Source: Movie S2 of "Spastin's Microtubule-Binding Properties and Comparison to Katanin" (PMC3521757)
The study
The authors use purified proteins, without cells, to study how two microtubule-severing AAA ATPases, human spastin and human katanin p60, interact with microtubules. They use single-molecule fluorescence microscopy, co-sedimentation and electron microscopy, and vary nucleotide, salt and protein domains.

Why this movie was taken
It is the katanin counterpart of a spastin movie made with the same setup. Full-length human katanin p60 with an N-terminal EGFP tag (green) was added to a flow cell, typically at 5-10 nM; the text describes this experiment in the presence of ATP (1 mM in the methods). Microtubules from pig brain tubulin, stabilised with paclitaxel and labelled with Alexa Fluor 555 (red), are held on the glass by anti-tubulin antibodies. Imaging is by TIRF, which shows fluorescence close to the glass. Single panel, red and green overlaid; image width 25.1 µm. The movie plays in real time; the printed clock runs from 00:00 to 01:09, apparently min:s.

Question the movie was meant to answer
How do individual GFP-katanin spots behave on microtubules over time: where are they, how long do they stay, and does their position change, and if so, how?

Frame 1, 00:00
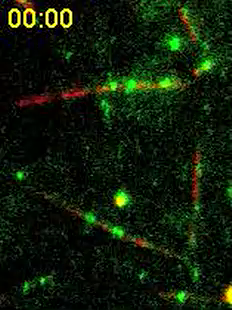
Katanin p60 is meeting microtubules here with no cell around them, so any behaviour must come from the enzyme, the polymer and the ATP in the buffer. The microtubules are hollow tubes of αβ-tubulin with acidic C-terminal tails on their surface, stabilised by paclitaxel and held to the glass by antibodies. From other work, katanin binds microtubules through its N-terminal region and AAA domain, and the current model is that it assembles into hexamers with ATP and threads tubulin tails through its central pore until subunits come out of the wall (PMC6618852). At nanomolar concentrations many molecules are probably not in complete hexamers, so this experiment tests the encounter itself: whether bound katanin stays put, slides along the lattice or lets go.

At time zero katanin is already bound. Three GFP-katanin spots sit on one half of the longest microtubule, two on the oblique one and a bright one on the tiny fragment beside the long microtubule's end, leaving most of the lattice bare. Their unequal brightness suggests different numbers of molecules. Other spots lie away from any visible microtubule. Those in line with the vertical microtubule or with each other may be on poorly labelled polymer; the isolated ones are probably stuck to the glass and can serve as stationary references. One also carries tubulin signal, perhaps a small aggregate. The patchy tubulin signal cannot be read as severing, because uneven labelling or height above the glass would look similar. Movement cannot be judged yet.

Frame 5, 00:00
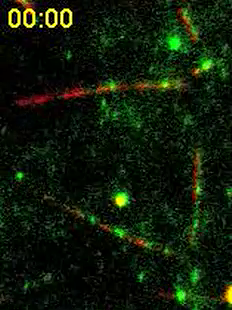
Katanin's hold on the lattice is already proving short-lived and uneven. Within the first second, the middle spot on the long microtubule dims where it sits and is gone, while the spots on either side persist, though fainter. Katanin also appears briefly between the middle and outer positions, then disappears again. On the oblique microtubule, one spot stays close to its place while its neighbour vanishes and a fainter one later appears near the same site. Katanin signal also comes up on the lower part of the vertical microtubule.

The glass-bound reference spots hold position, so stage drift is not responsible. Binding and release from solution would explain this, probably through weak electrostatic contacts with tubulin tails, but rapid sliding or stepwise bleaching could contribute. No spot can yet be followed continuously from one site to another. The tubulin pattern stays the same, but half a second is too short for that to say anything about severing.

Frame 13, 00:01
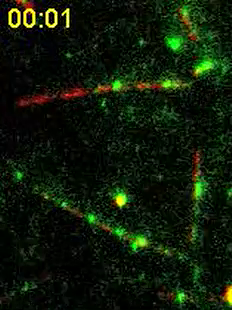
Katanin now looks mobile on the lattice as well as short-lived. On the long microtubule, the inner spot shifts about 0.6 µm along the axis toward the outer spot within a fraction of a second, then holds its new place while the isolated glass-bound spots stay still. A short slide of a loosely held complex, probably diffusing over the tubulin tails, fits best, though release and replacement nearby cannot be excluded. Between inner and outer spots, katanin signal spreads along the wall, resolves briefly into a separate spot, then disappears. Such spreading would be expected if molecules move within one exposure, but several brief binding events could produce it too.

Other complexes keep their place: the outer spot and two on the oblique microtubule persist. Katanin also accumulates midway down the vertical microtubule, and a bright signal lands abruptly on the oblique one, probably a multimer arriving from solution. No convincing break follows at these sites.

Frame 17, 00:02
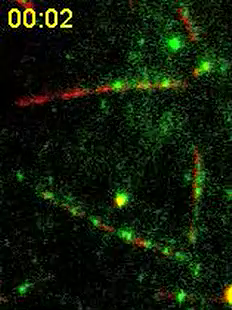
The katanin complex that landed brightly on the oblique microtubule has already dispersed or let go. Over less than about a second its signal dims, stretches along the wall and mostly disappears. Its stay was therefore brief. Stepwise bleaching could account for some of the dimming, but not for the stretching.

Nearby, another complex shifts along the same microtubule by about 0.5 µm toward the bright site, with changing brightness, and signal then appears a further 0.7 µm on, through another small slide or a new molecule. The next one up advances by about 0.8 µm, then slips back slightly, which fits thermal diffusion on tubulin tails better than directed stepping, although exchange with solution remains possible.

On the vertical microtubule the earlier accumulation spreads and resolves into two weaker spots, probably because molecules separate or exchange. On the long one, the inner complex stays put, while a second spot appears briefly beyond the outer one, then disappears.

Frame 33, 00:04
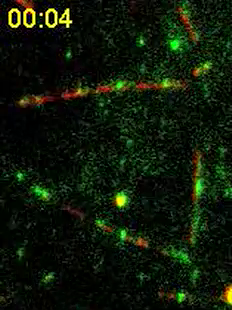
Katanin is gathering and spreading on the lattice within about two seconds, as expected if bound complexes are loosely held. Near the lower end of the oblique microtubule, two weak spots give way to one bright patch, which then loosens into a diffuse streak roughly 3 µm long. Several complexes probably met or landed there and then diffused apart, blurring within each exposure; part of that microtubule may also be waving off the glass.

Farther up, the mid-lattice complex fades, then signal reappears, spreads and becomes compact again close to its old site. The upper stretch loses most of its katanin before a fresh patch appears near the far end, so exchange with solution must remain in play alongside sliding.

On the long microtubule, the inner complex barely moves, so binding is not uniformly mobile. Katanin now also appears on the previously bare half. On the vertical one, it regathers midway. Darker stretches on the oblique microtubule are too changeable to call cuts.

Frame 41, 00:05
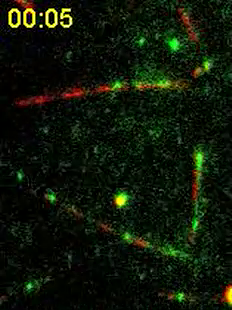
Katanin is redistributing along whole microtubules in about a second while a few complexes hold on. On the vertical microtubule, the mid-lattice cluster fades into a faint streak. Weak signal creeps toward the upper end over about half a second, and bright signal then appears there and far down the wall, about 7 µm apart, leaving the middle nearly bare. No complex can be followed down to the lower place, so a fresh landing from solution is likely there; at the upper end, diffusion along the wall and landing are both possible.

On the long microtubule, the inner complex broadens briefly and becomes compact again at nearly the same site. Between it and the outer one, katanin appears, vanishes, then gathers around the outer site and spreads into a streak, with diffuse signal beside the wall probably coming from unbound molecules. The opposite half has lost its katanin again.

On the oblique microtubule, the mid-lattice complex persists while the far-end signal comes and goes. The dark stretches seen there earlier have gone, so they were not cuts.

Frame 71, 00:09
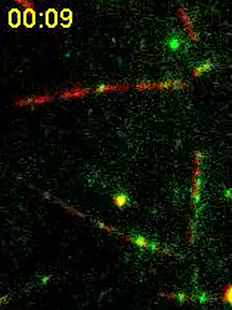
Katanin can hold one place for seconds and then leave quickly, so dwell times vary widely within this population. At the upper end of the vertical microtubule, a bright complex stays for about three and a half seconds and is much weaker at 00:09. From about 00:07 another complex holds the middle of that wall, drifting by under 1 µm, while weaker katanin spreads below it through landing, sliding or both.

On the long microtubule, the inner complex, which has kept within about half a micrometre since 00:01, brightens sharply and then vanishes within about a second. The outer patch lasts longer, flares, and is followed by a spot about 2 µm inward, which could be a slide or a replacement. Weak katanin also binds the barer half.

On the oblique microtubule, the complex near the upper end holds from 00:05, drifts about 1 µm back toward that end and is lost after 00:08, while a weak mid-lattice spot persists from about 00:06. Farther down, katanin leaves and later visitors bind 1.5–2 µm away, so nothing yet points to a favoured spot. The tubulin layer keeps the same pattern and brightness under all this while glass-bound katanin slowly dims, so it may be a still picture beneath the katanin recording; unchanged ends then cannot show whether this occupancy did damage.

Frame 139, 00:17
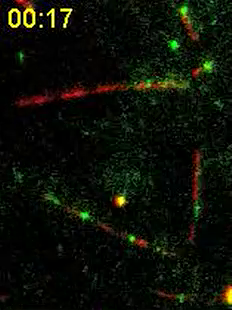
Katanin keeps its loose, wandering hold on the lattice, and one complex on the long microtubule now shows this clearly. From about 00:13 to 00:16 it stays near mid-lattice, shifting roughly half a micrometre outward and then back, before it is gone at 00:17. That reversal fits diffusion over tubulin tails rather than directed stepping, although swapping with nearby molecules remains possible. Weaker katanin then spreads along the outer half.

The oblique microtubule nearly empties by 00:13, then reloads: a complex on its upper part drifts about 1.5 µm inward in as many seconds, two close spots appear at 00:16, and the inner one remains. Another binds lower down within about 1 µm of where a complex sat at 00:10, which could be a favoured site or chance.

On the short upper microtubule, katanin binds near the lower end at about 00:11, spreads along the wall, then holds the upper end for more than four seconds, probably through sliding or landing there. The complex on the far half of the tiny fragment also lasts, so some binding to polymer is far more stable than the rapid turnover nearby.

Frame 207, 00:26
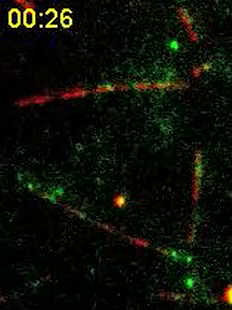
Katanin keeps reloading the lattice while individual complexes wander and leave. On the long microtubule, a complex appears near mid-lattice by 00:20 and remains traceable to 00:26, drifting about 1 µm toward the barer half, splitting briefly into two spots, then moving back by about half a micrometre. Loose diffusion fits this, with exchange possible. The outer complex barely moves from 00:19 to 00:22. The brightest signal is then about 2 µm inward, and later partway back, either a reversal or a replacement.

On the oblique microtubule, the mid-lattice complex brightens, and katanin then spreads and shifts toward the upper end. Most of that wall is bare by 00:25, but a complex bound at the lower end from about 00:24 stays, and others then gather near both ends. A blurred patch that jumps about between the microtubules at 00:25–00:26 is probably unbound katanin, consistent with supply from solution.

On the vertical microtubule, one complex holds the lower middle of the wall for about three seconds and leaves at 00:20; scattered katanin then covers most of the length by 00:23. The short upper microtubule loses its end-bound complex. The faint lower vertical wall looked the same before katanin bound it, so it is not a new cut.

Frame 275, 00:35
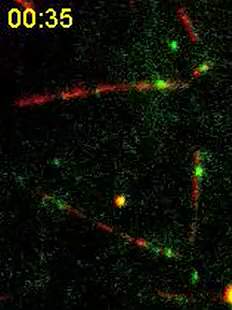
Katanin can stay on one microtubule for many seconds while wandering along it, clearest on the vertical microtubule. A mid-wall complex bound at about 00:27 can be followed for some eight seconds: it drifts about 1 µm toward the upper end by 00:31, back by roughly 1.5 µm, and is lost at 00:35. Its steps split evenly between the two directions, as thermal diffusion predicts, and brief visitors below it at 00:29 make it look like a streak. A second complex joins near the upper end from about 00:33 and a third moves about 2 µm down the lower wall in under two seconds, so three share the wall until only the upper one remains.

On the long microtubule, the brightest complex appears progressively outward from 00:26 to 00:29, about 4 µm in all. This could be diffusion or successive replacements. The wall then nearly empties before katanin regathers farther out. The oblique microtubule's lower part is occupied by a slowly drifting complex until about 00:30, clears, then is visited briefly near the same site.

Below the vertical microtubule's lower end, another complex arrives at about 00:30, elongates at 00:32 and remains, lying along a faint line of tubulin, so it is probably on poorly labelled polymer. The glass-bound references stay still.

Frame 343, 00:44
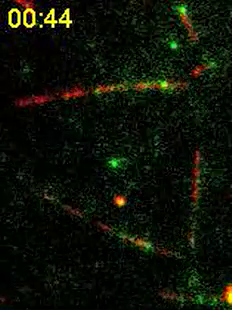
Katanin is still exchanging at every site, but how long it stays depends on the complex more than on the microtubule. On the vertical microtubule, the upper complex holds until about 00:36, slides about 1 µm down by 00:38 and is lost by about 00:39, some six seconds after it bound. Others then replace it nearby, overlapping it at first, and weak signal remains to 00:43. Katanin seen lower down at 00:36 and 00:38 is only brief visits.

On the long microtubule, the bright complex appears almost 2 µm inward at 00:36, then gives way to weak, spread signal before a compact complex returns to the outer half from about 00:43. The barer half is not avoided: a faint complex binds there at about 00:37 and wanders within 1–2 µm for six seconds. Katanin occupies the oblique microtubule's upper end until about 00:37 and again from about 00:41 to 00:42, then leaves as signal gathers lower down.

Katanin on the tiny fragment shifts toward its far end, flares at 00:42 and nearly vanishes. On the faint polymer below the vertical microtubule, a complex shifts about 1 µm up and back by 00:38 and stays past 00:42, so long holds recur on several filaments.

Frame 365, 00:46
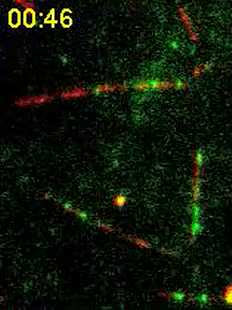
Katanin reloads wall that was bare a second earlier, and this time supply from solution looks like the main source. The oblique microtubule is almost empty through most of 00:45, then about four complexes appear along most of its length within roughly half a second. By the end of 00:46 two remain, both on the upper part; one of them may have crept about 2 µm from mid-lattice. Near-simultaneous landings fit the burst better than sliding from one site, though a bound cluster could have scattered.

On the vertical microtubule, katanin first streaks the upper half, then resolves into a spot at the upper end and one lower down. The end complex holds for nearly two seconds while the other disappears, and fresh katanin abruptly covers the faint lower wall. That binding suggests polymer still exists there, despite its weak tubulin signal.

On the long microtubule, two sites about 2.5–3 µm apart stay occupied for much of the interval with small shifts, beside diffuse signal probably from unbound katanin. The short upper microtubule loses its end complex, while the fragment along the lower edge takes up katanin at two sites.

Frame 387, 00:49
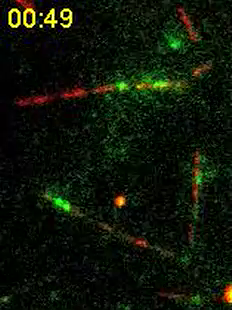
Katanin is staying on one stretch of the long microtubule while neighbouring stretches turn over, so local residence and exchange run side by side. The inner complex there remains traceable for the full three seconds, shifting outward by less than about 1 µm and spreading along the wall around 00:48. That suits a loosely held multimer, or a few molecules repeatedly rebinding. The complex at the outer end lasts until 00:48, then fades. A compact one then appears about 4 µm inward of the persistent complex at 00:49, probably a landing, since nothing bridges the distance.

The oblique microtubule empties by 00:47, then takes up two complexes near its upper end. Half a second later they are replaced by one patch about 2 µm long at the lower site, through merging or loss of the upper complex.

On the vertical microtubule, lower-wall katanin fades, rebinds and leaves again. Katanin also visits the tiny fragment briefly at 00:48, supporting real binding there.

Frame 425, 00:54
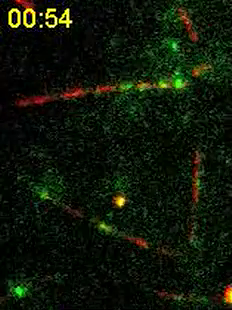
Katanin is still sampling the lattice quickly, and the oblique microtubule now shows where apparent movement stops being sliding. A bright complex near its upper end disappears as 00:50 begins and, in a single exposure, an equally compact one sits about 5 µm farther down, itself gone by 00:51. That is far faster than any complex followed here moves, so release and a fresh landing fit much better. Katanin returns close to that mid-lattice site at 00:53 and 00:54, and also regathers near the upper end.

On the long microtubule, the outer of two complexes stays put until 00:51 while signal on its inner side closes from about 4 to 2 µm, by sliding or replacement. The inner signal fades, the outer site weakens but stays occupied, and a bright complex appears beyond it near the outer end at 00:54.

Katanin covers the vertical microtubule's lower, then upper wall, and clears within about a second. The tiny fragment's far end is occupied again around 00:51–00:52. A bright complex lands at 00:53 on the line of the faint filament below the oblique microtubule and stays still, held either by that filament or by the glass.

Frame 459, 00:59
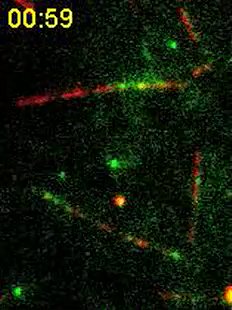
Katanin now keeps one region loaded while its arrangement there changes by the second. On the long microtubule, the outer complex appears about 2 µm inward at 00:55, shifts slightly back, then spreads. Two patches about 3 µm apart follow at 00:57, and after dimming, signal covers roughly 5 µm by 00:59. Back-and-forth diffusion plus exchange probably explains this.

On the oblique microtubule, katanin near the upper end stays traceable from 00:55, creeping inward by about 1.4 µm before loosening, the slow movement expected of a weakly held multimer. The mid-lattice site is reoccupied briefly at 00:58. On the vertical microtubule two complexes are bound at 00:57; the lower one leaves, while near the upper one a complex takes hold from about 00:58 and remains at 00:59.

The isolated spot below the short upper microtubule nearly disappears at 00:56 and returns in place, so fading alone does not prove release. Near the bright complex that landed at 00:53, transient katanin lines up with faint tubulin, strengthening the case for a poorly labelled filament there.

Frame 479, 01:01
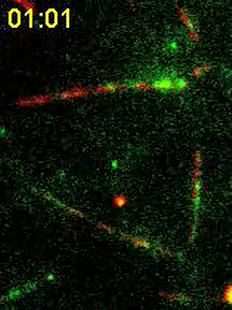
Katanin empties from the long microtubule and reloads it within about two seconds, so even a heavily occupied wall is held only loosely. The signal covering 5 µm breaks into a few weak spots and is almost gone by 01:00. Two complexes then appear together on the outer half at 01:01, most likely landing from solution. The one near the end stays put, while the inner signal brightens and closes the gap from about 4 to 2 µm, through sliding, replacement or further landings.

On the vertical microtubule, the mid-wall complex bound since about 00:58 persists throughout, shifting by about half a micrometre, with a brief visitor at the upper end. Katanin then streaks down the faint lower wall, probably by diffusion and fresh binding. The oblique microtubule loses both end complexes by 01:00 and regains only weak, spread signal.

Around the bright complex below the oblique microtubule, katanin now lines up over roughly 4–5 µm, strong support for the barely visible filament suspected there.

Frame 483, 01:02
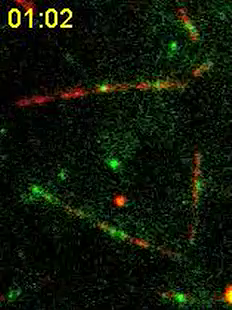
Katanin lets go of its most heavily loaded stretch within about half a second while loading others. On the long microtubule, the outer of the two bright complexes is lost almost at once. The inner signal shifts about 1 µm inward, dims, and ends slightly back outward, fitting diffusion plus release. Nearer mid-lattice, another complex persists and drifts outward by roughly 0.5 µm, so loose and longer holds coexist on one wall.

Katanin on the oblique microtubule gathers near the upper end, appears as two complexes about 2.5 µm apart, then spreads between them as a fresh patch lands mid-lattice. The lower vertical wall empties, while the short fragment below the oblique microtubule's lower end gains a bright complex.

Diffuse signal moves away from the long microtubule toward a glass-bound spot, which brightens without moving. Earlier notes credited such haze to unbound katanin, but shifting illumination may contribute and exaggerate some apparent binding or loss.

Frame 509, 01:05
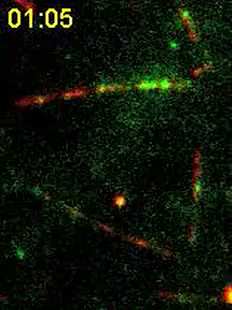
Katanin reloads the long microtubule in a burst after its wall had nearly cleared. The mid-lattice complex dims to about half after 01:03 but holds its place within half a micrometre through 01:05, a weak complex settles on the barer half, and the outer half stays sparsely occupied until late in 01:04. One spot then brightens there, and within about half a second katanin covers roughly 3.5 µm. Several landings, probably followed by short slides, fit better than one complex spreading. Haze surrounds this stretch just as the central glass-bound spot disappears, so shifting illumination may exaggerate the burst; bleaching or release could also explain that loss.

On the short upper microtubule, katanin leaves, then rebinds and remains near one end for nearly two seconds. The vertical microtubule keeps its mid-wall complex, now held for about seven seconds, while a bright visitor at its lower end vanishes. The oblique microtubule's upper-end complex lasts until about 01:04 and that wall then empties; the short fragment below it loses its complex almost immediately.

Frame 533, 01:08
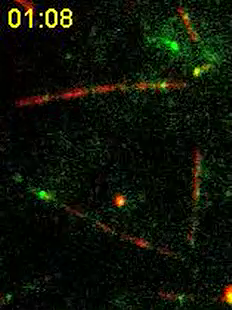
Katanin continues with short holds, small drifts and quick exchange. On the long microtubule, the burst is short-lived: its inner patch goes within about half a second, while the outer complex holds its place until 01:07, dims and is lost. Katanin then appears about 1 µm inward and, more weakly, back near the old site, through rebinding or a short slide.

The oblique microtubule reloads along most of its length at 01:06. Two complexes about 3 µm apart persist on its upper half; the upper one creeps inward by roughly 0.7 µm, as loose diffusion would allow, while the other is lost or merges after signal fills the space between them.

The vertical microtubule's mid-wall complex leaves at about 01:06, after some eight seconds, and katanin holds the upper end for about a second. The complex on the short upper microtubule wanders inward by about 0.7 µm and partly back, and a new one binds the tiny fragment's near end at 01:08. The tubulin layer still shows no change and no dye fading after more than a minute, so it cannot report whether this binding cuts or trims the polymer.

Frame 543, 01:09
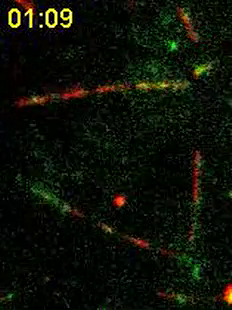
Katanin's closing second repeats the pattern of the whole minute: compact complexes loosen into spread populations. On the long microtubule, the outer-half complex brightens and shifts inward by almost 1 µm, then gives way to weaker signal over roughly 5 µm by 01:09. Diffusion, perhaps with fresh landings, fits better than directed stepping, because signal extends to both sides. Katanin on the tiny fragment also spreads from its near end along its length.

On the oblique microtubule, the upper-end complex holds for most of the interval, then becomes a dim streak of about 4–5 µm. A patch lower down comes and goes within about half a second, and katanin last appears beyond the visible lower end, perhaps on poorly labelled polymer or simply near the glass. The glass-bound spot stays put, so drift does not explain these changes.

Katanin therefore binds for anything from a fraction of a second to several seconds and wanders without visible bias. The unchanging tubulin layer marks where the microtubules lie, but leaves open whether any were damaged.

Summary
Katanin p60 works here as a loosely held, exchanging population on paclitaxel-stabilised microtubules. Complexes land from solution, wander along the wall and let go. Tubulin's acidic tails probably help hold them, although in other work katanin also binds lattices lacking tails (PMC6618852). At 00:00 compact complexes sit on the long and oblique microtubules; one stays almost fixed on the long microtubule until about 00:06. Others wander for many seconds, best seen on the vertical wall (00:27–00:35 and 00:58–01:06), and bare wall can reload within half a second (00:45–00:46, 01:05). Compact spots often become streaks of several micrometres (00:59, 01:09), through diffusion, several landings or both. The movie does not test severing: the tubulin signal stays constant to within a few per cent for 69 s, with no fading while glass-bound GFP loses about 40%, as if one still picture lay under the katanin recording. A companion movie with 5 nM unlabelled katanin and ATP shows microtubules shortening and vanishing, but over many minutes. In other work, 5 nM GFP-katanin forms puncta that diffuse along the microtubule and is too dilute to sever (PMC6618852).

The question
The movie answers this largely. Katanin spots occur along the wall and at ends, with a few on the glass. Many stay under a second, but others stay four to eight seconds or more: the end of the short upper microtubule (00:13–00:21), the mid long microtubule (00:20–00:27), and the vertical wall twice. On the faint polymer below the vertical microtubule one stays about twelve seconds, and the outer long site is occupied even longer from 00:43, probably with exchange. Position does change. Mobility ranges from nearly fixed (00:01–00:06) to wandering over 1–2 µm with reversals, equivalent to roughly 0.1 µm²/s, while glass-bound spots jitter by only about 0.05 µm. Tracked complexes step about equally in both directions, which fits diffusion rather than directed stepping. A 5 µm jump within one exposure at 00:50 is release and landing. Bleaching is slow, so it explains few of the sudden losses. Sliding and replacement still cannot always be separated where complexes crowd.

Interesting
Katanin looks scarce on one half of the long microtubule, but the diffuse katanin signal also falls about tenfold toward that end, and relative to it binding is not clearly poorer. Faint complexes do bind and wander there for seconds (00:37–00:44, 01:02–01:09). Uneven illumination is therefore the likely cause; I am fairly confident. A flat-field image would settle it.

Katanin returns again and again to one place on the outer long microtubule (00:00–00:06, 00:19–00:22, 00:33–00:36, 00:43–00:56). A lattice defect or modified tubulin could create such a site, but it lies where illumination is brightest; confidence is low to moderate. Repeated visits on the oblique microtubule are scattered over several micrometres and look like chance. Binding maps corrected for illumination and compared with random landings would help.

Katanin reveals polymer that dye barely shows: a line about 6 µm long below the oblique microtubule and a 2 µm piece beyond the vertical one's lower end, each visited repeatedly. Poor labelling or height above the glass could explain them; I am fairly confident they are filaments. Interference reflection microscopy would show unlabelled microtubules directly, and imaging tubulin live would test whether seconds-long holds damage the wall.

